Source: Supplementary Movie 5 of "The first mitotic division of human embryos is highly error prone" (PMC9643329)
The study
The authors film chromosomes live in fresh human zygotes donated to research, to see how they behave in the first cell divisions after fertilisation.

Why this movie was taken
It shows one deselected embryo, 3172(ii), in its first mitosis. Deselected embryos were unsuitable for treatment because they had an unexpected number of pronuclei (1 or 3) or looked unfertilised when checked; which applies here is not stated. The zona pellucida was removed and the embryo was bathed in SiR-DNA, a far-red fluorescent DNA dye. One widefield fluorescence channel is shown in inverted grey, so darker means more signal. Stacks of 60 planes 1.5 µm apart were taken every 10 or 15 min; whether the movie shows a projection or selected planes is not stated. The first frame has no clock; the last reads 03:45, probably hours:minutes. Display contrast differs between the first and last frames. No scale bar; the paper gives a human zygote as about 115 µm across.

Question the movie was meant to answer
How are the chromosomes arranged, and how do they move, during this embryo's first mitosis?

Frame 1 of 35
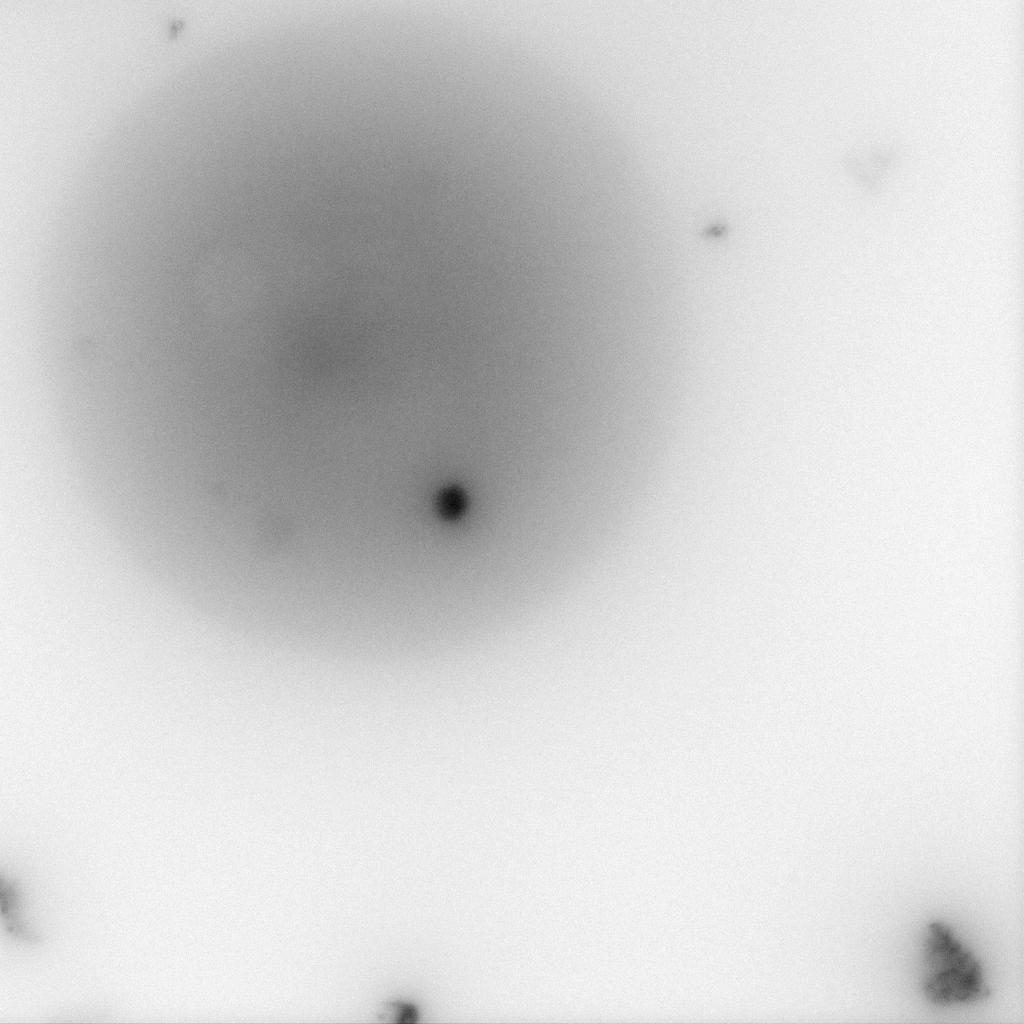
This is a human zygote, a single very large cell about to divide for the first time. Normally the egg and sperm genomes sit in separate pronuclei, which move together before their envelopes break down. The condensed chromosomes are then captured by microtubules, aligned and pulled apart. In human zygotes the sperm usually contributes the centrioles, but spindle assembly is slow and error-prone, and other work suggests that the parental genomes can remain partly separate on the early spindle. SiR-DNA binds DNA, so the movie can follow chromosome condensation, alignment and segregation, but not the microtubules. This embryo was deselected, so its number of genomes and centrosomes may be abnormal.

At this point the zygote is undivided and round, and no individual chromosomes or metaphase plate can be seen. The cytoplasm carries a diffuse haze, probably unbound dye and out-of-focus light, with a vaguely denser patch near the cell centre that could be a pronucleus or chromatin out of focus. The one strongly stained body, roughly 6 µm across if the cell is about 115 µm, is compact DNA: probably a polar body nucleus lying over or under the zygote, or possibly a condensed sperm head. The stage is therefore most likely before or at mitotic entry, but this frame alone cannot settle it.

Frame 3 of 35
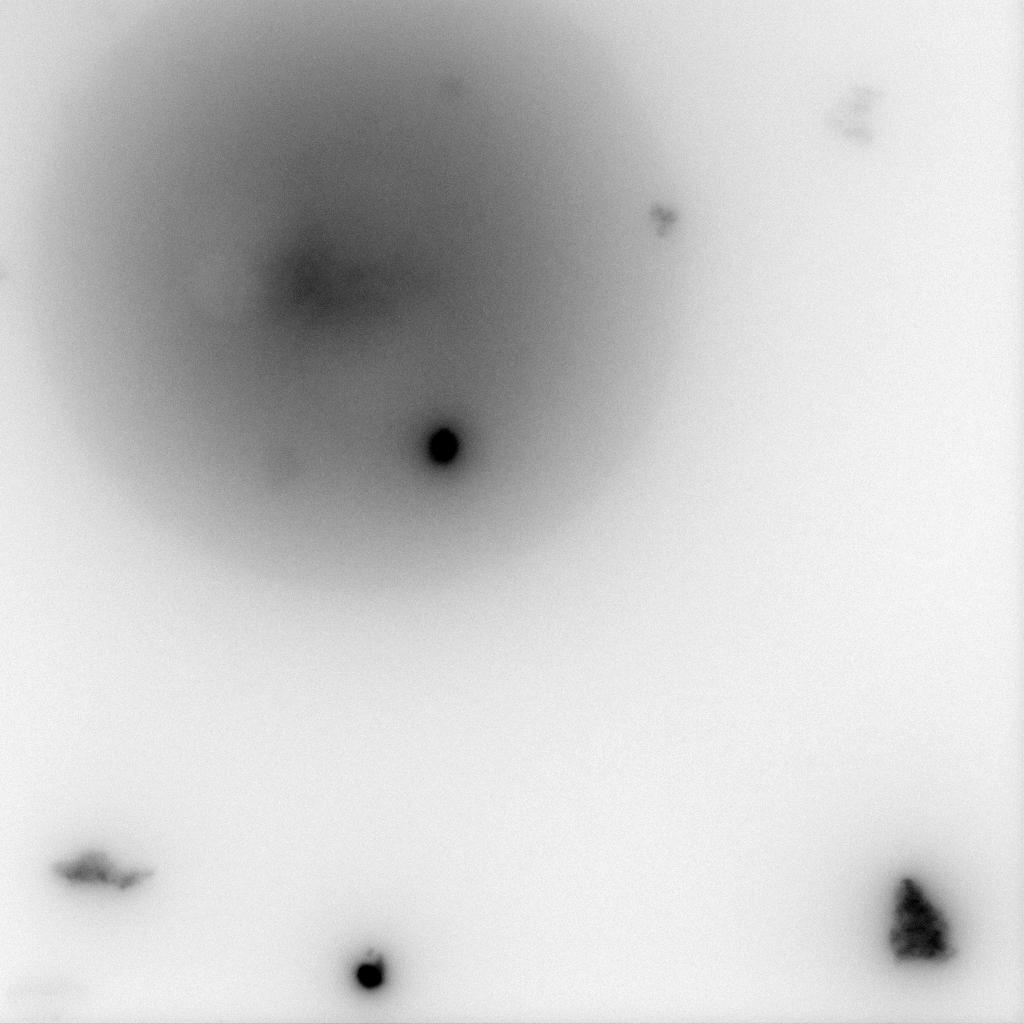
The zygote is still undivided, and its DNA stain is becoming easier to see while its chromosomes stay unresolved. The vague central patch has persisted and sharpened into a broad, uneven region with an extension to one side, so it is now more likely to be a real structure: pronuclear or early mitotic chromatin, probably lying out of focus. A rounder, dye-poor area beside it could be a vacuole, though a pronucleus cannot be excluded.

The darkening is not by itself evidence of condensation. The cytoplasm, the compact DNA body and the stained material outside the cell all darken too, which fits SiR-DNA still entering and binding, or a change in focus or display. The compact body keeps roughly its place relative to the central patch as the embryo drifts, and keeps its shape, which favours an attached polar body over active chromosomes. No chromosome alignment or segregation is visible yet.

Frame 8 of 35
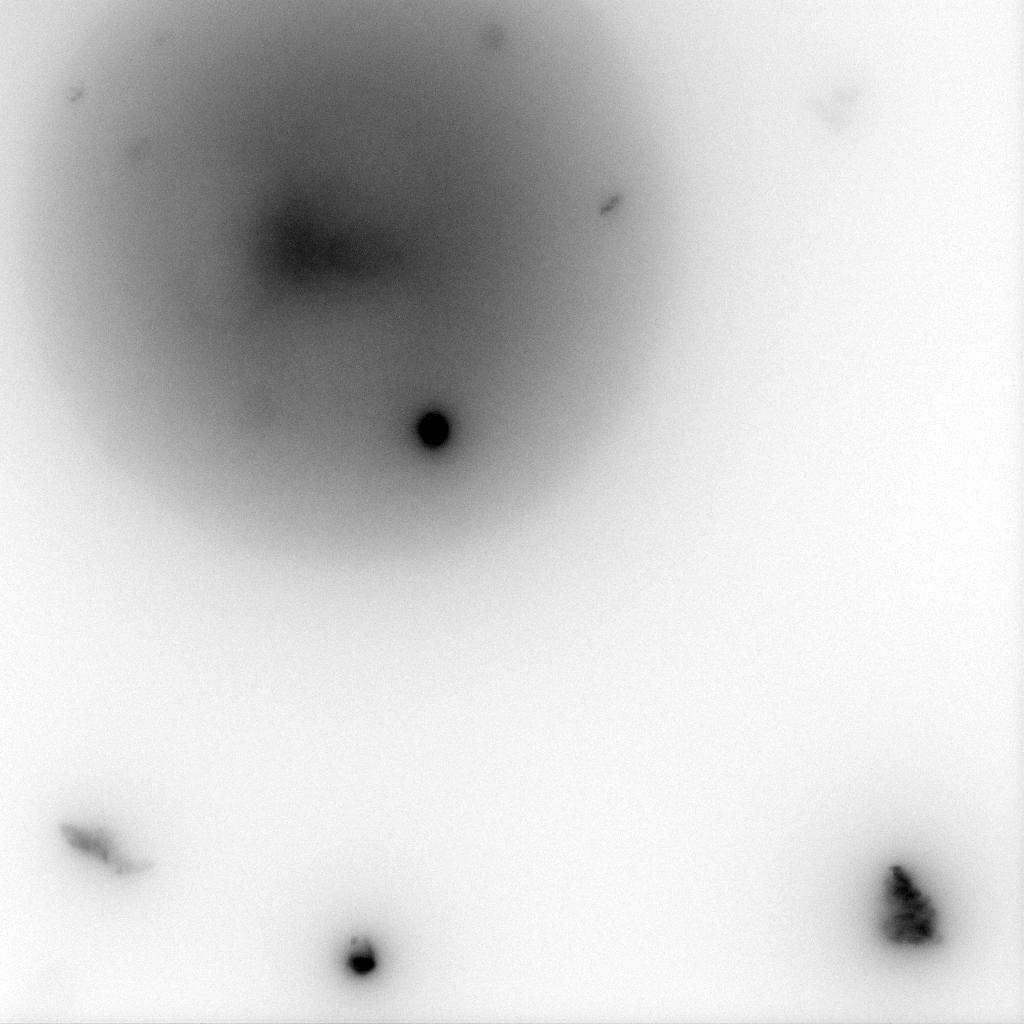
The zygote remains undivided, and its central chromatin appears to be holding its arrangement rather than aligning or separating. The DNA-stained region keeps one broad, dense side and a tapering extension through the whole interval, about 25 by 18 µm, so it is a persistent structure near the cell centre. Its lopsided outline could reflect two or more adjoining pronuclei or a loosely gathered early mitotic chromosome mass, seen out of focus. In other zygotes, chromosomes cluster where pronuclei meet (work cited in PMC8563290). Faint paler, rounded zones flank the stained region here, which would suit pronuclear interiors with little chromatin, but they are barely above the haze and no envelope is resolved.

The central region and cytoplasm darken while the surroundings lighten and some stained material outside the cell fades. That fits SiR-DNA accumulating inside the zygote, though display or focus changes could contribute, and condensation remains unproven. The small dye-poor disc beside the chromatin is fainter but still present, so nothing here points to envelope breakdown. The compact DNA body stays intact and separate, still consistent with a polar body.

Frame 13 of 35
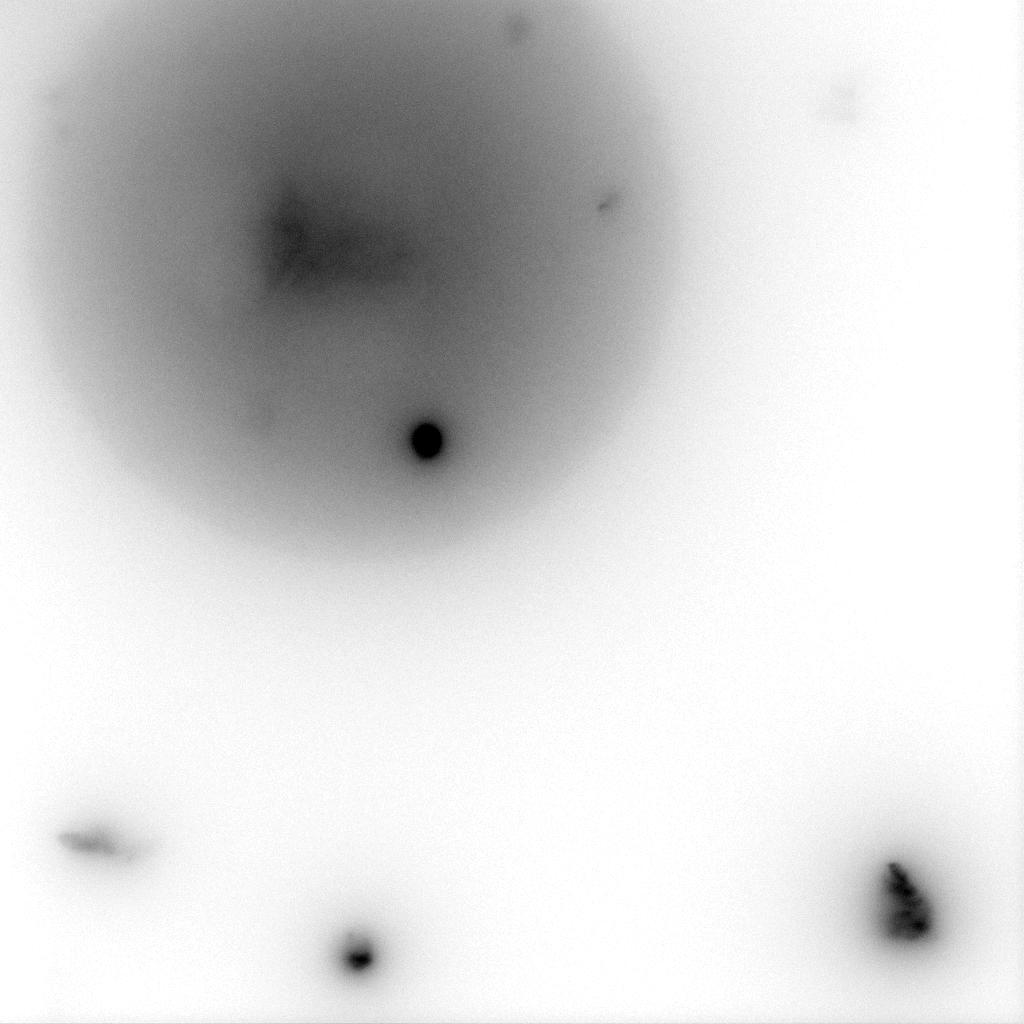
The zygote most likely still has its chromatin packed in or between pronuclei before envelope breakdown, because the stained region keeps its size, contrast and position while its outline only sharpens. It now reads as a T or wedge, with a broad bar roughly 15 to 20 µm long and a blunt arm extending from its middle, against a haze that stops darkening and slightly lightens. Chromatin concentrated along the faces where pronuclei touch could give such angular edges. A T junction would suit three pronuclei meeting, one of the reasons embryos in this study were deselected, and paler rounded zones lie faintly on the sides of the T. Both points are guesses, since no envelope is resolved. In a zygote of the same study that later divided in two (its Supplementary Movie 1), a similar dense bar also persisted for many frames before the clock started.

Chromosomes on a three-poled spindle can also align in a Y (seen in a human zygote in PMC11199590), so early mitosis is not excluded, but nothing moves here as chromosomes seeking a plate would. The compact DNA body remains separate and takes no visible part. Neither anaphase nor cleavage has begun visibly.

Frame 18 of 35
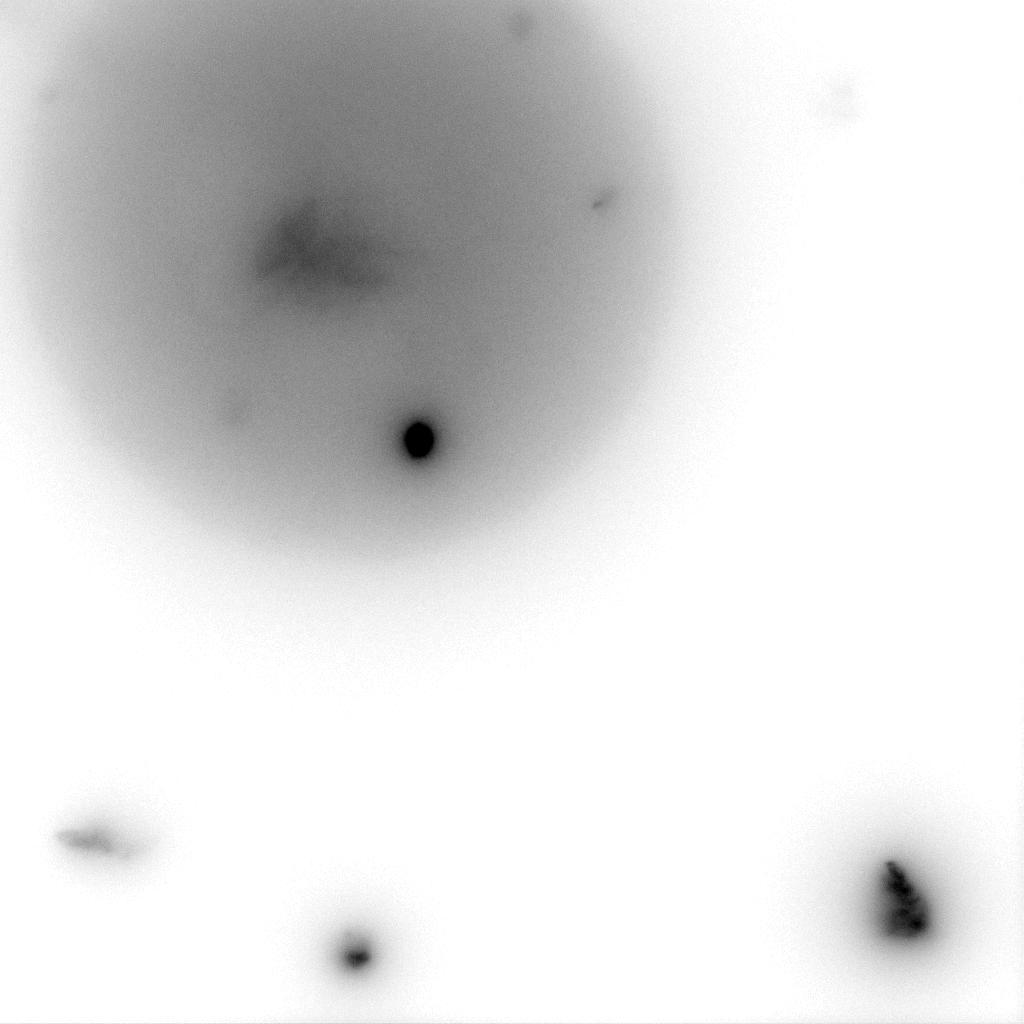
The zygote still holds its chromatin together in one mass, which is slowly reshaping, probably as pronuclei shift against each other while their chromatin condenses before envelope breakdown. The dense bar tilts by roughly 15 to 20 degrees while the compact DNA body and the cell edge hardly move, and by the end the arm and bar blend into a more compact, triangular mass. A tilt in depth or a redistribution of chromatin could look the same, and rotation of an already formed spindle is possible but less likely, since no plate has appeared.

The cytoplasm fades steadily, but the chromatin keeps its contrast above it, so DNA is not being lost; free dye bleaching or display scaling is the likelier cause. The small dye-poor disc beside the chromatin and the paler zones flanking it are still faintly present, which again fits intact pronuclei, though no envelope is labelled. No chromosome groups separate and no furrow forms.

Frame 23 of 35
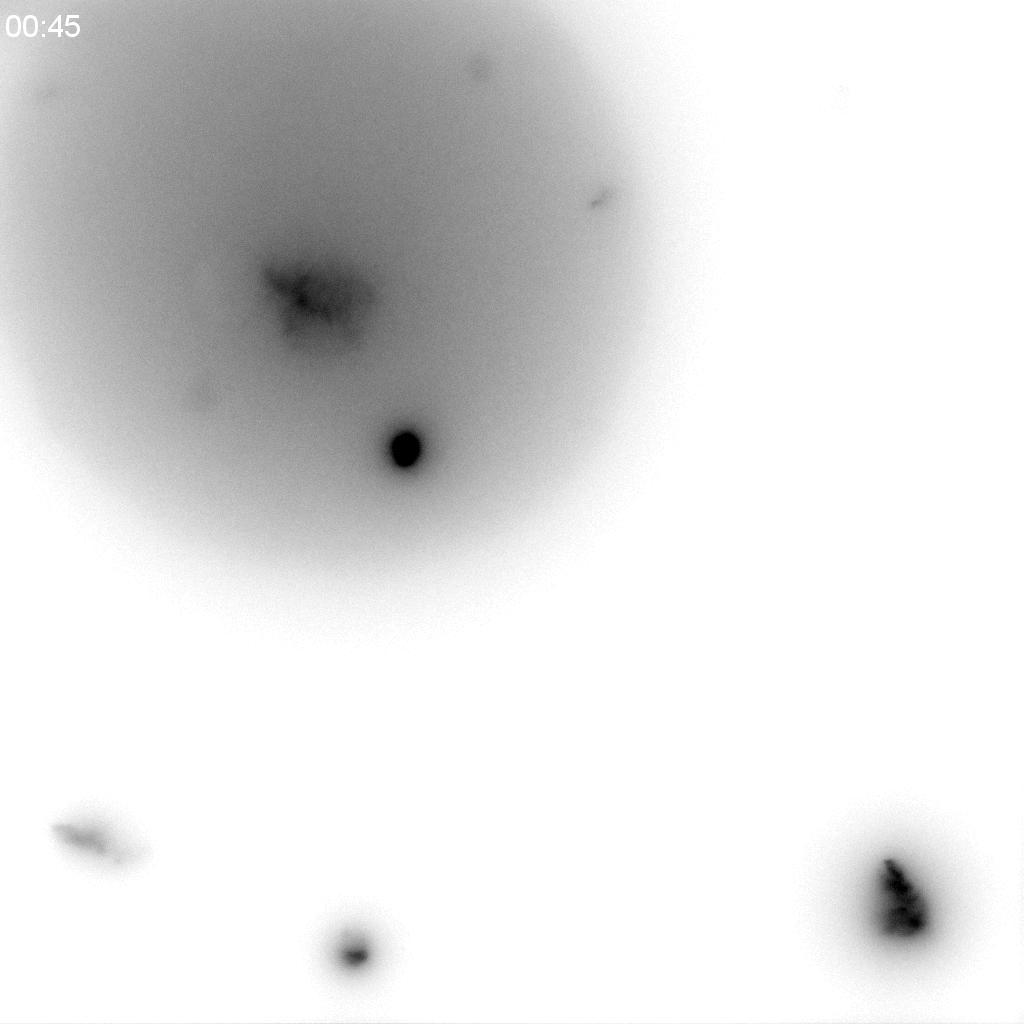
The zygote appears to have only now entered prometaphase: its condensing chromatin gathers into one clumpy mass, probably as nuclear envelopes break down and spindle microtubules begin capturing chromosomes. The chromatin first resolves into a smaller and a larger clump with a paler gap, then merges by the next frame into a denser cluster roughly 18 µm across; over these two steps it ends about 8 µm nearer the compact DNA body. The faint pale zones that flanked the chromatin are largely gone, as expected when pronuclei lose their envelopes, while the small dye-poor disc remains and is therefore better explained as a vacuole. The movie's clock starts at the merger. In Supplementary Movie 6 of the same study, the clock starts as faint pronuclear rims give way to distinct clumps, so zero probably marks envelope breakdown.

The two clumps could be separate parental genomes, but that is a guess, and a focus change may sharpen them. By 00:15 a dense ridge with a fainter fan on one side has formed, and through 00:45 the ridge darkens and tilts while the whole mass narrows slightly. This suggests incomplete alignment, a tilted plate, or two plates lying across each other. Neither anaphase nor furrowing is visible.

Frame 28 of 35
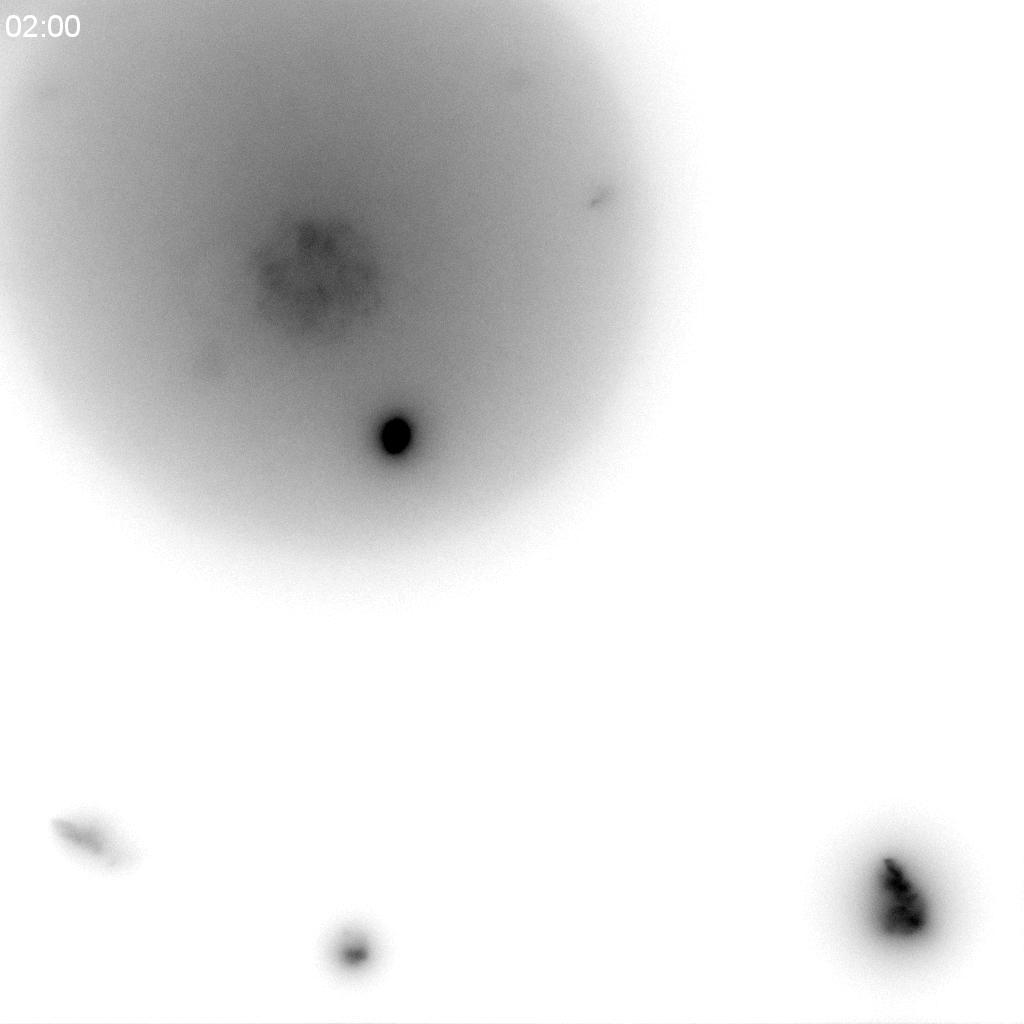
The zygote holds its chromosomes in one mass for another hour, then abruptly loosens them, probably at anaphase onset as sister chromatids lose cohesion and spindle forces spread them. The dense ridge steepens until about 01:15 and then holds its angle, while the mass tightens and darkens and the fan beside it develops pointed corners. By 01:45 this four-cornered star fits two metaphase plates crossing at an angle, and the paper's own legend describes two overlapping spindles in this embryo. In mouse and bovine zygotes each parental genome first builds its own spindle, and the two normally align and merge by metaphase (PMC8563290, PMC9528162). A single multipolar spindle or a tilted, incomplete plate could look similar, because the poles are unlabelled.

By 02:00, within one 15-minute interval, the ridge is gone. In its place, the chromosomes form a paler, roughly round cluster about 21 µm across, with small clumps separated by lighter gaps. The polar body barely changes in sharpness, so refocusing alone is an unlikely cause. The timing is ordinary: a zygote in Supplementary Movie 1 splits one plate in two at 02:15, so abnormal geometry has not visibly delayed this one.

No distinct daughter groups are visible. The chromatids may be separating along the viewing axis or in several directions, but a plate swinging face-on, or chromosomes scattering without anaphase, could look similar. The cell has not begun to furrow.

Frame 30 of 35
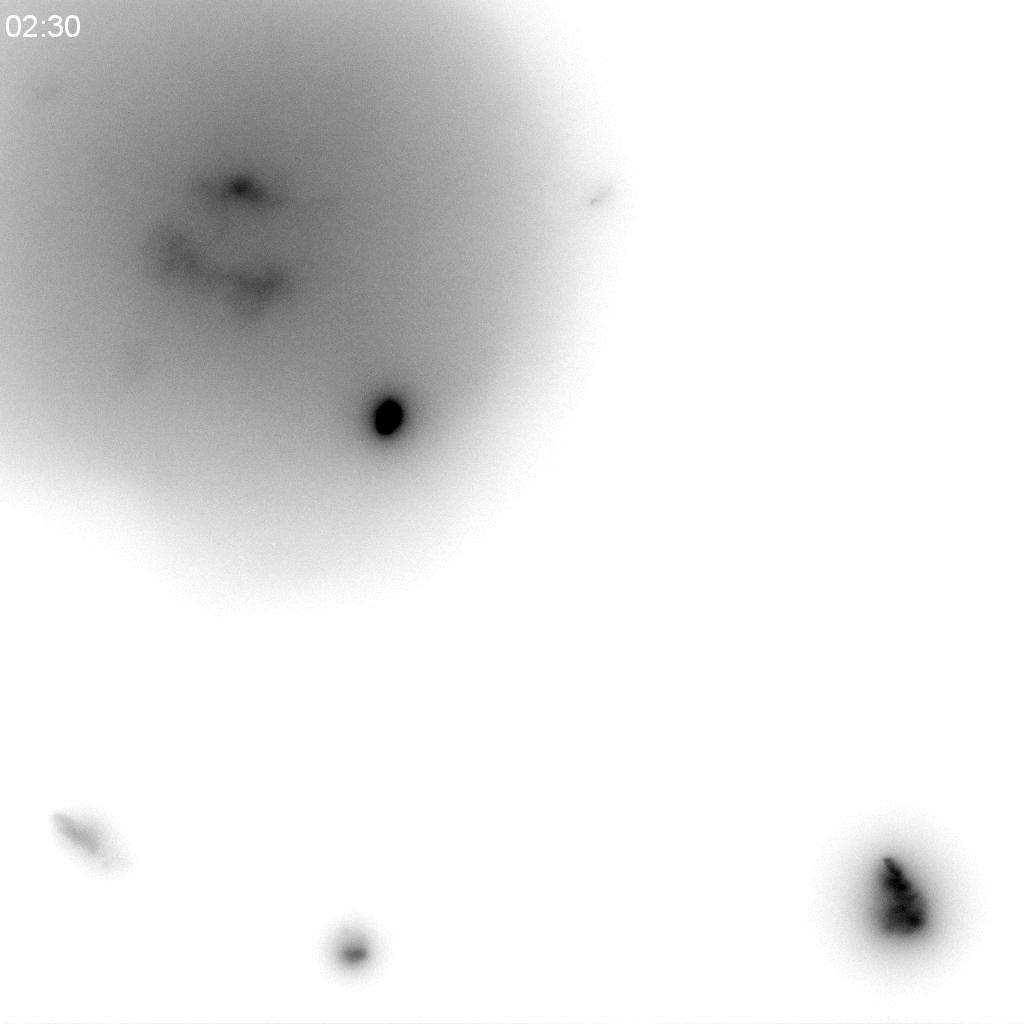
The zygote is now in anaphase, pulling its chromosomes apart in more than two directions. By 02:15 the round cluster has opened into a compact mass and a crescent about 15 µm away, with a pale gap between. By 02:30 the crescent has thickened at its ends into two clumps still joined by a chromatin bridge, so the three dense areas form a roughly equal-sided triangle. The gap barely widens after 02:15, so most of the movement seen here was quick.

This makes the plate swinging face-on at 02:00 unlikely. The compact mass carries about 43% of the DNA stain and each end of the crescent about 25 to 30%. That is what two overlapping spindles set at an angle, as in the paper's legend, could give if one set from each overlapped in the compact mass and the other two diverged. Focus affects such estimates, so one spindle with three unequal poles fits almost as well. A bipolar anaphase with one bent set remains possible while the bridge persists.

The cell has also begun to change shape: its margin flattens, then indents, roughly in line with the space between the two linked clumps. This is probably an early cleavage furrow, which spindle microtubules normally position between separating chromosome groups. The compact polar body DNA stays apart.

